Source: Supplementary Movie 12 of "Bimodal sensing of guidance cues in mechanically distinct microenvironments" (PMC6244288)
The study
The authors print thin lines of type-I collagen on soft or stiff polyacrylamide gels, as parallel lines or crossed grids, and film how human breast carcinoma cells spread and protrude along them. They use drugs to test the parts played by contractility, formins, microtubules and Arp2/3, the complex that nucleates branched actin.

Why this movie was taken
It shows an MDA-MB-468 cell in 50 µM CK666, an Arp2/3 inhibitor, on a stiff gel (G' = 50 kPa) carrying an orthogonal collagen grid. Single panel. Grey is transmitted light, showing the unlabelled cell; red is the fluorescently tagged collagen pattern. Lines are 1 µm wide and 15 µm apart, which gives the scale; there is no scale bar. The printed clock (hours:minutes) runs from 00:00 to 03:00 over 181 frames, about 1 min per frame by that clock. The drug is kept in the medium throughout.

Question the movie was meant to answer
How do the shape and protrusions of an Arp2/3-inhibited cell change over time on a stiff grid offering two perpendicular sets of collagen lines?

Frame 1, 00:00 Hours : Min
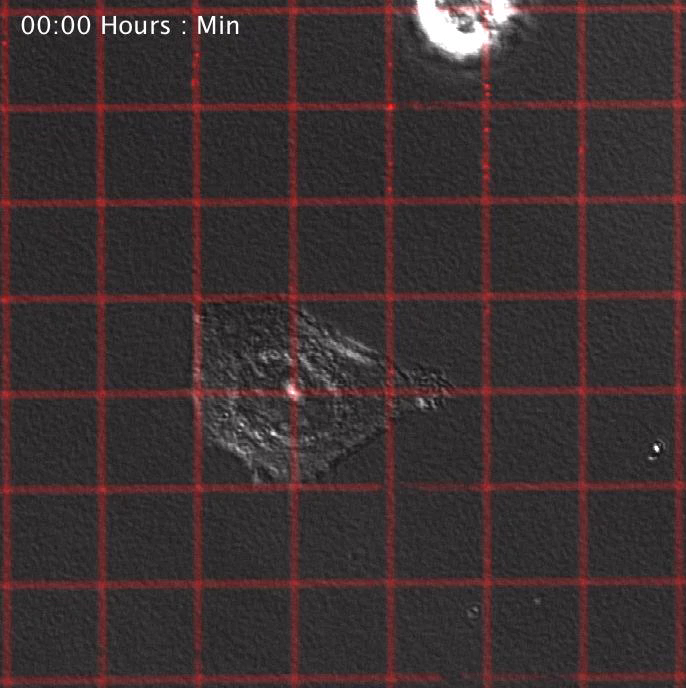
This breast carcinoma cell can grip only collagen, so its integrins, mainly the collagen-binding ones, must anchor it to 1 µm lines while its body spans the non-adhesive gel between them. In spreading cells, Arp2/3 normally builds branched actin that pushes out broad lamellipodia, formins elongate unbranched filaments and bundles, and myosin II tensions the network. A 50 kPa gel resists that pull, which generally favours mature adhesions and strong tension. With CK666 blocking Arp2/3, the movie asks which protrusions remain, and whether the cell settles on one line direction or keeps using both.

At the start the cell is already well spread, about 40 by 30 µm, and holds both sets of lines. One side runs straight along a collagen line and an adjoining side ends at a perpendicular one, while its oblique edges cut across bare squares, as expected of a cortex under tension between anchors. Linear streaks beside one oblique edge are possibly actin bundles, though nothing labels actin here. Opposite the flat side, the cell tapers into a protrusion reaching about 10 µm past the last crossing along a single line, with a rough, perhaps ruffling tip. So Arp2/3 inhibition has not prevented spreading, but one frame cannot show whether this tip is advancing or retracting.

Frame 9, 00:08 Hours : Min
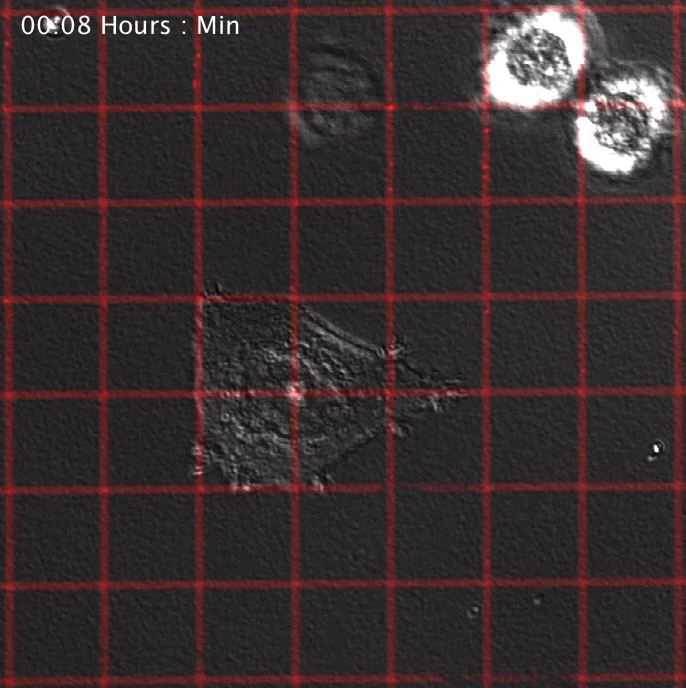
The cell keeps its existing anchors, probes the collagen at many points and fills in the one corner it had left bare, so it has not committed to one direction. Small spiky protrusions appear first where its edge meets the line opposite the upper flank. Within about five minutes they also appear on the perpendicular line near the base of the pointed end, and then at both corners of the flat side. The lower corner advances roughly 7 µm down the flat side's line, and by 00:08 the body has closed nearly all of the bare bay between that line and the bottom one, so spread area grows by 10-15%. The leading tip gains only about 2 µm, but narrows from a blunt, rough end to a point centred on its line.

This pattern fits finger-like protrusions built from unbranched, probably formin-elongated actin and stabilised where integrins find collagen, with cytoplasm then filling between them. Arp3-deficient fibroblasts spread in a similar way, using filopodia as tracks (PMC7882613). Residual Arp2/3 activity cannot be excluded. Between anchors, the upper oblique edge now bows inward, as expected if myosin tension pulls on a membrane that cannot stick to bare gel. The round cells nearby change position abruptly, so they are probably loosely attached or floating rather than crawling.

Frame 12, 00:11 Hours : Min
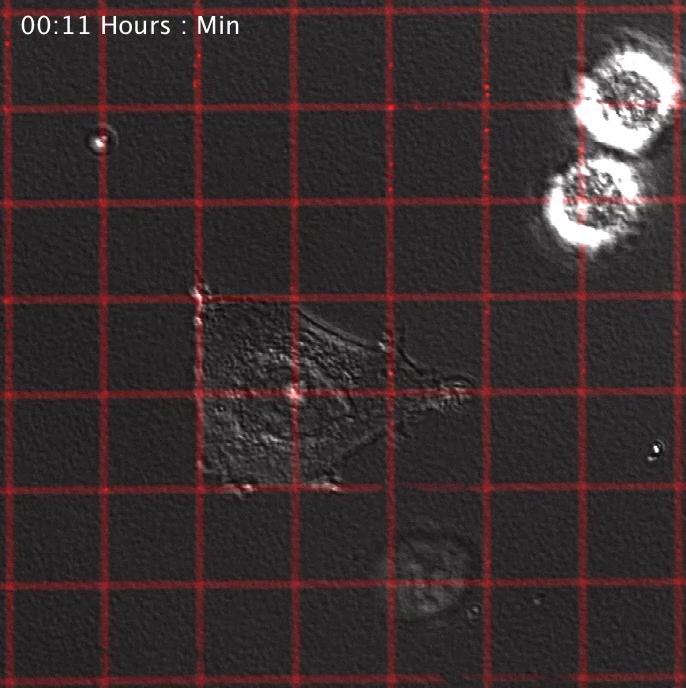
The cell keeps redistributing its probing among anchors, and now protrudes along both line directions. At the upper corner of the flat side, the spikes concentrate on the crossing and reach about 2-3 µm past it along the line the flat side follows. Small protrusions on the upper flank and bottom edge also shift about 2 µm along perpendicular lines, while those at the lower corner largely subside. This local turnover suggests short-lived actin protrusions that last only where adhesions form, though adhesions are not labelled.

The leading tip advances only about 1 µm and becomes rounded again, so its earlier narrowing was a fluctuation rather than commitment to a pointed form. Behind it, a smooth concave edge now links the tip to the flank anchor, as expected of a contractile cortex spanning bare gel. A defocused cell sweeping past confirms that it is floating; the faint arc it briefly casts beside the flank is not a lamellipodium.

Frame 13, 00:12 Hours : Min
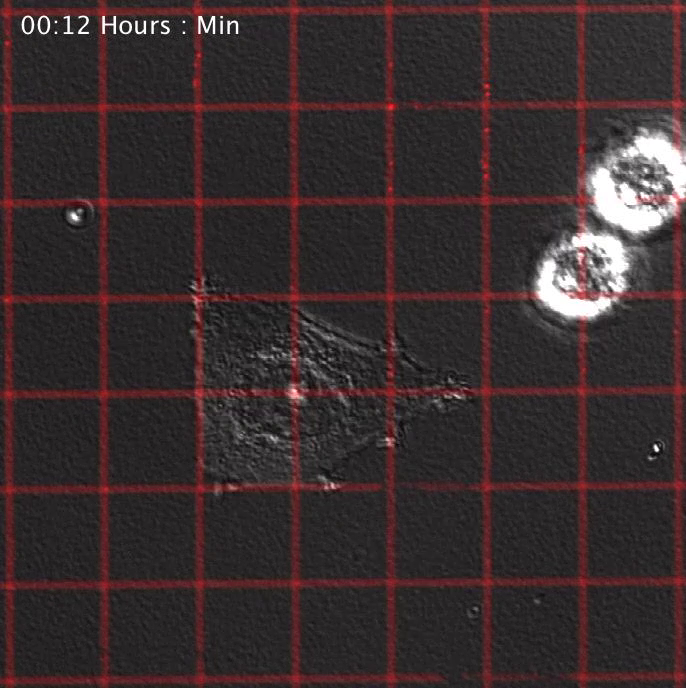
The spread cell holds its shape and anchors through this minute while small protrusions keep turning over where its edge meets collagen. On the perpendicular line below the base of the pointed end, a compact protrusion becomes distinct, while the spikes on the same line at the upper flank grow less prominent. The bottom-edge protrusion nearer the flat side shifts about 3 µm toward the lower corner. Such rapid local change without movement of the whole edge fits short-lived actin protrusions being reused along existing contacts, and both line directions remain in play.

The leading tip gains no clear ground but looks more frayed, as if split into fine spikes. Streaks beside the upper oblique edge stand out more, possibly tensioned actin bundles, though a slight focus shift could also reveal them.

The paired round cells and a small particle all shift about 11-13 µm in roughly the same direction, so moving medium is probably carrying them.

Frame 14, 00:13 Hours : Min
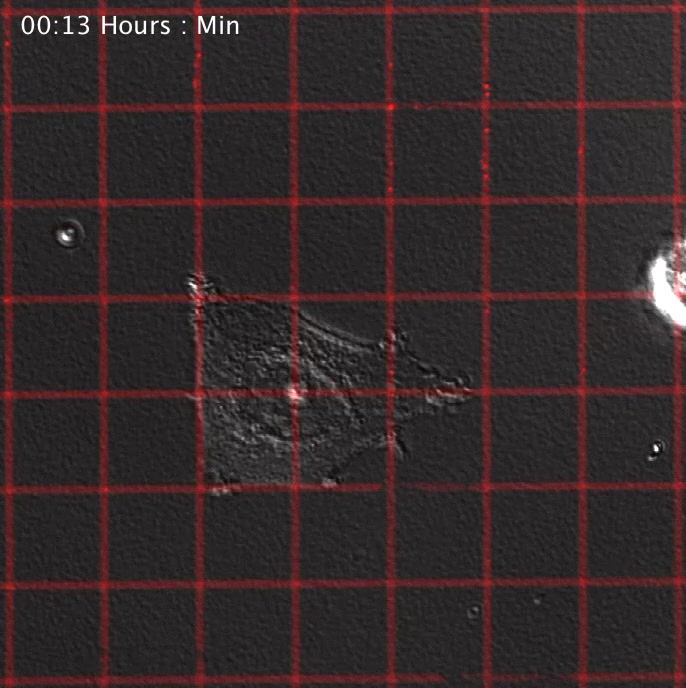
The cell keeps its overall outline and anchors while it reshapes the pointed end and continues to probe from its contacts. The compact protrusion below the base of that end becomes a slender finger about 3 µm long that veers slightly off its collagen line over bare gel. Such a finger can therefore form without following collagen exactly. Whether it lasts without a grip is the next test. Its shape and growth within about a minute fit bundled, unbranched actin, although a thin membrane fold is possible.

Spikes become prominent again at the upper flank anchor, reversing their brief decline. The edge from there to the tip fills outward and roughens, so its earlier concavity was not a stable tension arc. Across the cell, the lower oblique edge bows inward, probably because cortical tension outweighs protrusion there. The leading tip makes no clear advance, so this activity has not yet become net extension along either line direction.

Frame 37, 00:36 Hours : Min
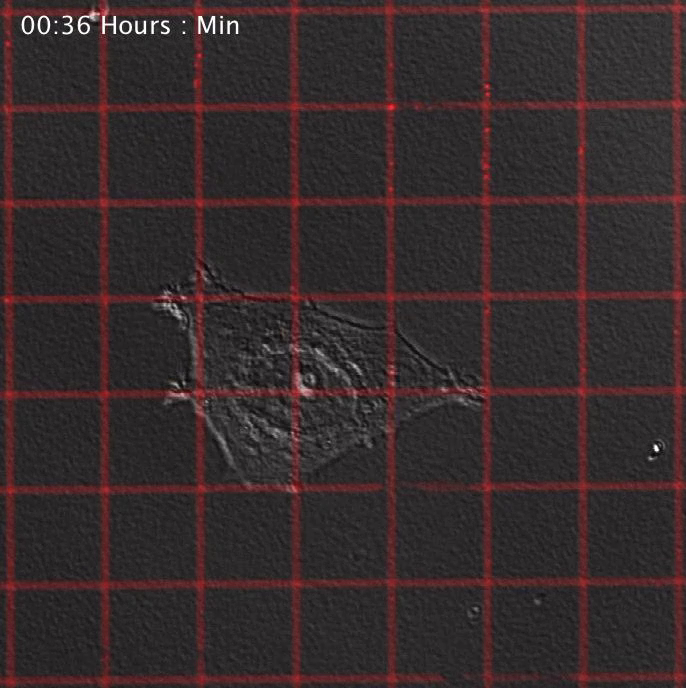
The cell is exchanging adhesions, extending both ends along the leading tip's line direction while giving up ground on one side. From the upper corner of the flat side, a protrusion grows outward from about 00:17 and now reaches 6-7 µm along the line. A second starts at the middle crossing by about 00:32 and extends to roughly 5 µm. The leading tip reaches the next crossing by 00:28 but does not pass it, so the cell lengthens from about 44 to 51 µm without a single dominant front. The upper corner also keeps a spike on the perpendicular line.

Meanwhile, the lower corner first completes its spread: its spikes gather on the crossing itself between about 00:15 and 00:21. It loses them by 00:23, then withdraws 7-8 µm along the bottom line. Reaching two crossing collagen lines was therefore not enough to hold it. Adhesions there probably fail as myosin pulls the edge in, leaving an oblique span over bare gel. New protrusions elsewhere may draw on the same membrane and actin, but this is a guess. The off-line finger is gone by 00:21, consistent with poor grip, though fingers on collagen also turn over.

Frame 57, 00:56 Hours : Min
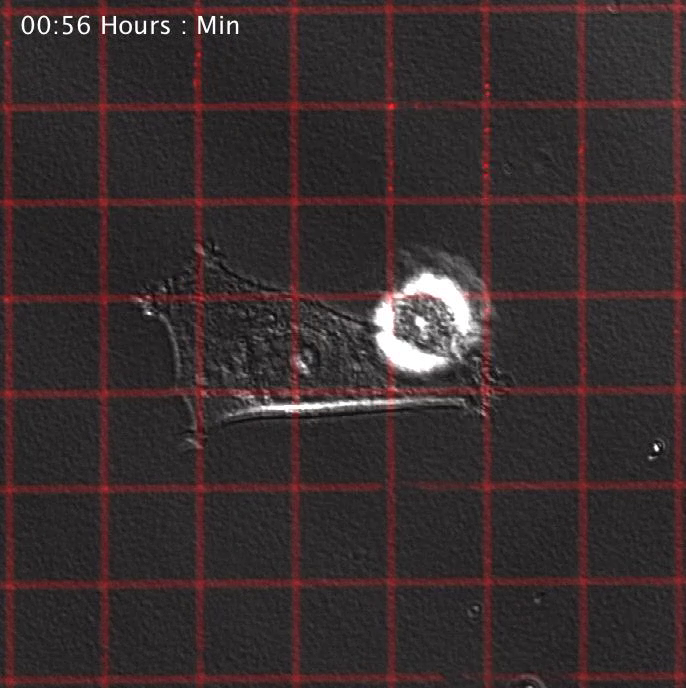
The cell gives up its last hold on the bottom line and pulls that side in about 12 µm, exchanging a corner for a taut edge between two anchors. The retreating margin narrows to a single contact and leaves the bottom line by about 00:40, but stays pinned as a sharp corner on the perpendicular line, sliding along it until it is about 5 µm from the bottom line at 00:44. That pin then gives way: the corner rounds off and the edge recoils about 3 µm within a minute, then straightens over the next several. Slow peeling of adhesions, then failure and myosin-driven recoil, fits this sequence best. The nuclear region shifts about 4 µm the same way. The thick ridge along the edge may hold an actin cable, although bunched membrane or a steeper margin would give similar relief contrast.

The cell meanwhile grips more firmly at both ends. At the middle crossing, its sideways spike disappears, and by 00:46 a protrusion reaches about 8 µm down the perpendicular line. The leading tip also branches there: it spreads both ways along the crossing line and pushes about 3 µm past it. With Arp2/3 inhibited, protrusions still turn corners at crossings. The body elongates to about 58 µm, but its ends use both directions.

The bright round cell over the flank is another drifting cell.

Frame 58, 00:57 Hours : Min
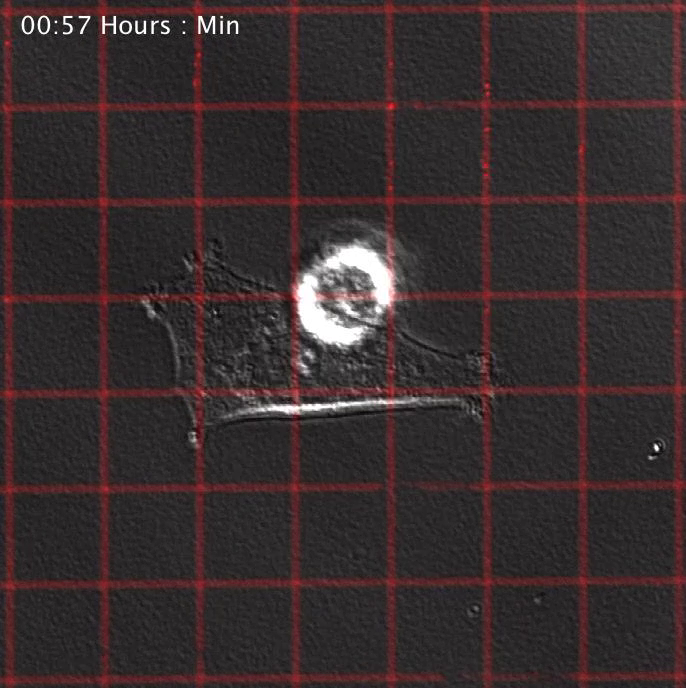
The cell holds its two-direction grip with no net advance this minute, keeping its span under tension while small protrusions turn over at the anchors. As the floating cell drifts about 13 µm back over the body, it uncovers the branched leading end. That end straddles its crossing, spreading about 6 µm one way and 4 µm the other along the perpendicular line. The upper branch was largely hidden before, so its appearance is not evidence of sudden growth. Its frayed margins fit clusters of short actin protrusions stabilised on collagen.

From this end, a smooth concave edge runs back toward the upper flank over bare gel, and the opposite ridge stays almost straight. Both fit myosin tension borne by a few collagen contacts. At the middle crossing, the downward protrusion's tip becomes more compact and the taut edge meets it more directly, perhaps loading that contact. The perpendicular spikes at the upper corner of the flat side splay off their line, but one minute cannot separate this from their usual turnover.

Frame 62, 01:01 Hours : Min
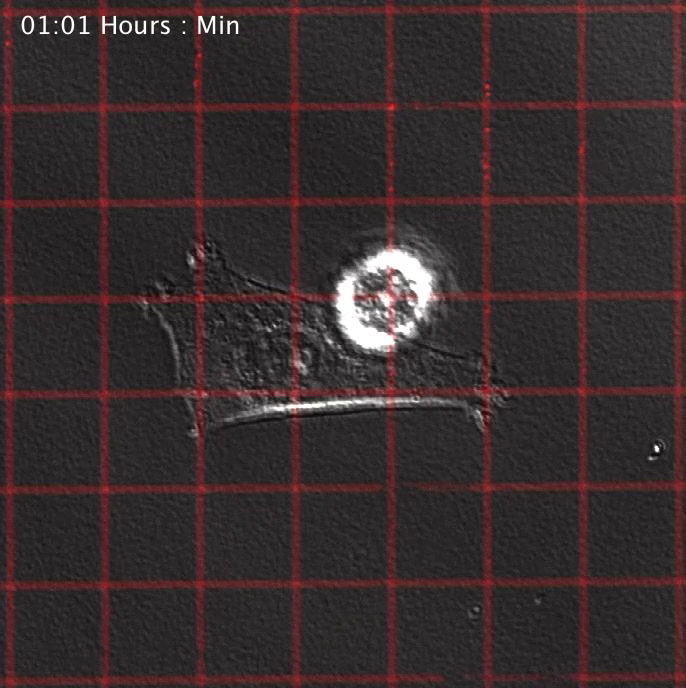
The cell holds its elongated, two-direction grip and remodels its branched leading end within the reach of collagen. The tip pushes forward along its original line direction, peaks at 01:00 roughly 2-3 µm ahead of where it began, then slips back slightly. In the last minute, the lower branch gathers into a narrower spike that extends about 2 µm farther down the perpendicular line. The taut ridge now curves into this branch, which has probably become its loaded anchor. This fits local actin assembly gaining ground where integrins hold, while tension rather than protrusion shapes the unanchored edges. At the upper corner of the flat side, splayed spikes regroup closer to their perpendicular line, so the earlier splaying was turnover.

The round cell creeps only about 6 µm, mostly before 00:59, much more slowly than its last 13 µm jump. It may be touching the spread cell, so purely free drift is no longer certain. Its passing exposes an oval in the body, possibly the nucleus.

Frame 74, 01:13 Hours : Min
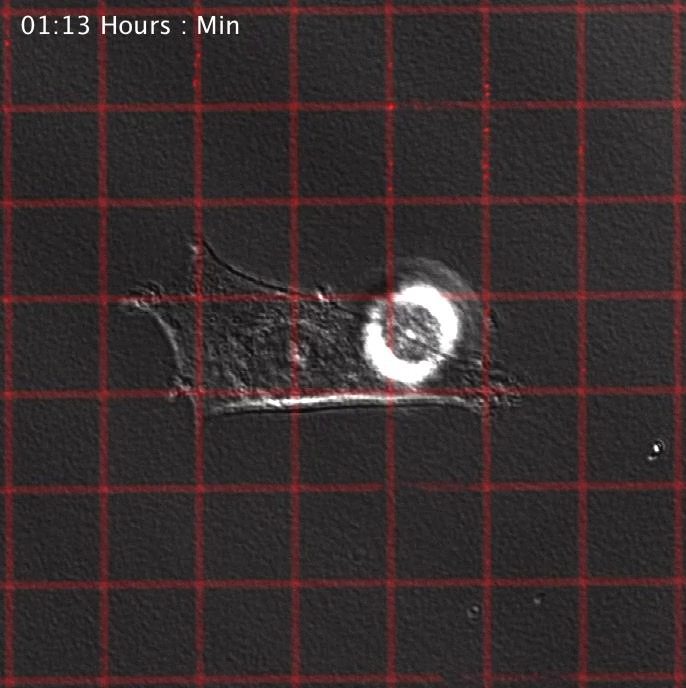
The cell shifts its grip toward the leading tip's line direction, lengthening from about 58 to 63 µm while giving up perpendicular footholds on its straight-ridged side. The leading tip gains roughly 2 µm by 01:07 and holds it. The lower branch beside it disappears by about 01:09, so it was not the durable anchor I proposed. The downward protrusion at the middle crossing also shortens by about 3 µm; the ridge flattens and moves closer to the horizontal collagen line, as expected if myosin tension takes up slack when adhesions fail.

Later, the opposite end extends about 3 µm, mostly after 01:09, and a new spike sprouts sideways at the middle crossing. Commitment remains incomplete, because the upper corner keeps a perpendicular spike nearly 10 µm long, now thinner and joined to a smooth concave edge, probably under tension.

The round cell wobbles within about 8 µm rather than drifting off, so it is probably weakly tethered. It may have hidden the small flank spikes now visible beside it.

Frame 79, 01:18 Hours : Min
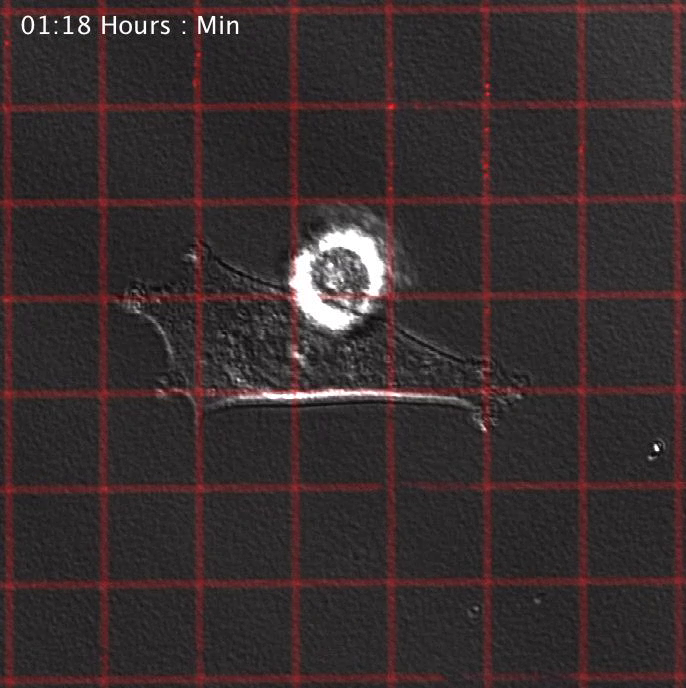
The cell restores a perpendicular foothold at its leading end, so its shift toward one line direction was not a commitment. The lower branch lost around 01:09 starts to re-form by about 01:15 and now reaches roughly 5-6 µm down the crossing line, while the forward tip makes no clear net gain. The taut ridge bends into this branch again, as expected if new adhesions there carry myosin tension. Regrowth at the same crossing, with Arp2/3 inhibited, fits repeated actin protrusion captured by collagen, probably formin-driven.

The upper flank's spikes shrink and are no longer distinct by 01:16, leaving a smoother edge that suggests less probing or a weakened hold there. At the middle crossing, the sideways spike lengthens by about 2 µm. Overall length stays near 63 µm, so the cell is swapping small contacts beneath a stable span.

The round cell jumps about 14 µm in the last minute, so any tether was weak or has released.

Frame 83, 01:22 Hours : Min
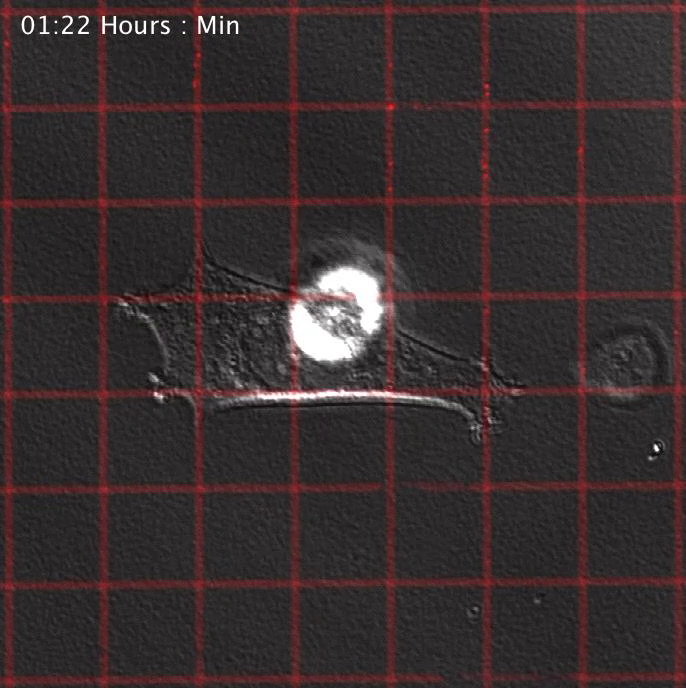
The cell maintains its span and restructures its outposts, strengthening one perpendicular foothold while another weakens. At the leading end, the recovered lower branch makes little headway until 01:20, then lengthens to about 7-8 µm with a broader, frayed tip. The ridge curves more steeply into it, consistent with tension passing to that contact. Beside it, the forward fan narrows to a point on its collagen line without net advance, perhaps because unanchored protrusions collapse first.

At the upper corner, the rough knob on the perpendicular spike disappears between 01:20 and 01:22, leaving a thin strand and a tapered edge. Protrusion there has probably stopped while a residual adhesion still holds. The sideways spike at the middle crossing extends only about 1 µm and forks.

A defocused cell sweeps past at 20-30 µm per minute while the round cell shifts only about 6 µm, so a loose tether to the spread cell again looks likely, contrary to my doubt at 01:18.

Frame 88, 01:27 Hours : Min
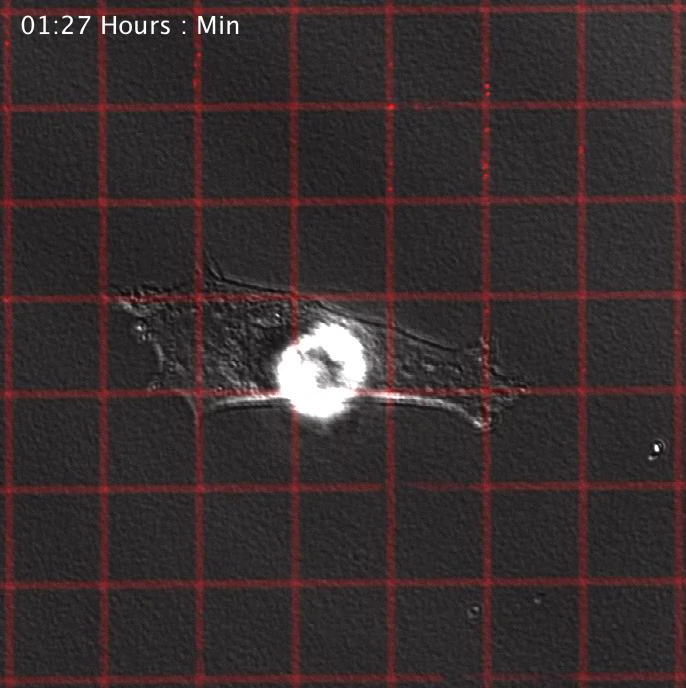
The cell swaps footholds again, letting the upper corner slip while rebuilding both the leading end and the flat side. At the upper corner, the body edge retreats about 3-4 µm and slides off its perpendicular line, mostly from 01:24. A thin, slanted strand remains. It probably acts as a retraction fibre, still held by residual adhesion while myosin pulls the cortex away.

At the leading end, the upper branch regrows about 3 µm along the perpendicular line, mainly by 01:25, and the forward point widens into a rough fan. Meanwhile, the lower branch shortens 1-2 µm and becomes compact. On the flat side, the sideways spike shrinks, but the concave edge roughens and moves outward about 2 µm over bare gel. That membrane advanced without obvious underlying collagen, so tension does not always dominate between anchors; local protrusion or slackening could explain it.

The round cell moves about 9 µm over the body, gradually, again suggesting a loose tether, and exposes an upper flank with no distinct spikes.

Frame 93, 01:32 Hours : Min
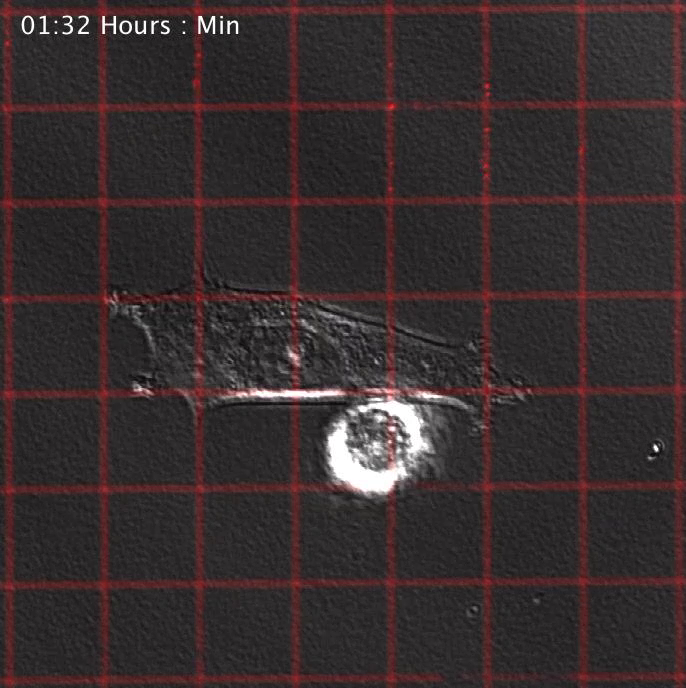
The cell pulls the flat side back into a taut arc, undoing the bulge over bare gel seen at 01:27 while keeping its overall span. Between 01:28 and 01:30 the rough margin there smooths and bows inward by about 1 µm. At the same time, the sideways spike at the middle crossing regains 2-3 µm along its line, and the far end above it gathers into a frayed knob on the collagen, close to the next crossing. The bulge was therefore transient. Protrusion persists at collagen contacts while myosin tension probably reclaims the unsupported edge between them.

The strand at the upper corner swings back toward its perpendicular line, so it still acts as a small foothold rather than merely a detaching fibre. At the leading end, the forward fan makes no clear net advance and the lower ridge straightens, probably with less pull on the lower branch.

The round cell slips off the body, about 11 µm in the last minute, exposing an oval that is probably the nucleus. The spread cell barely responds, so it was not bearing much load from its neighbour.

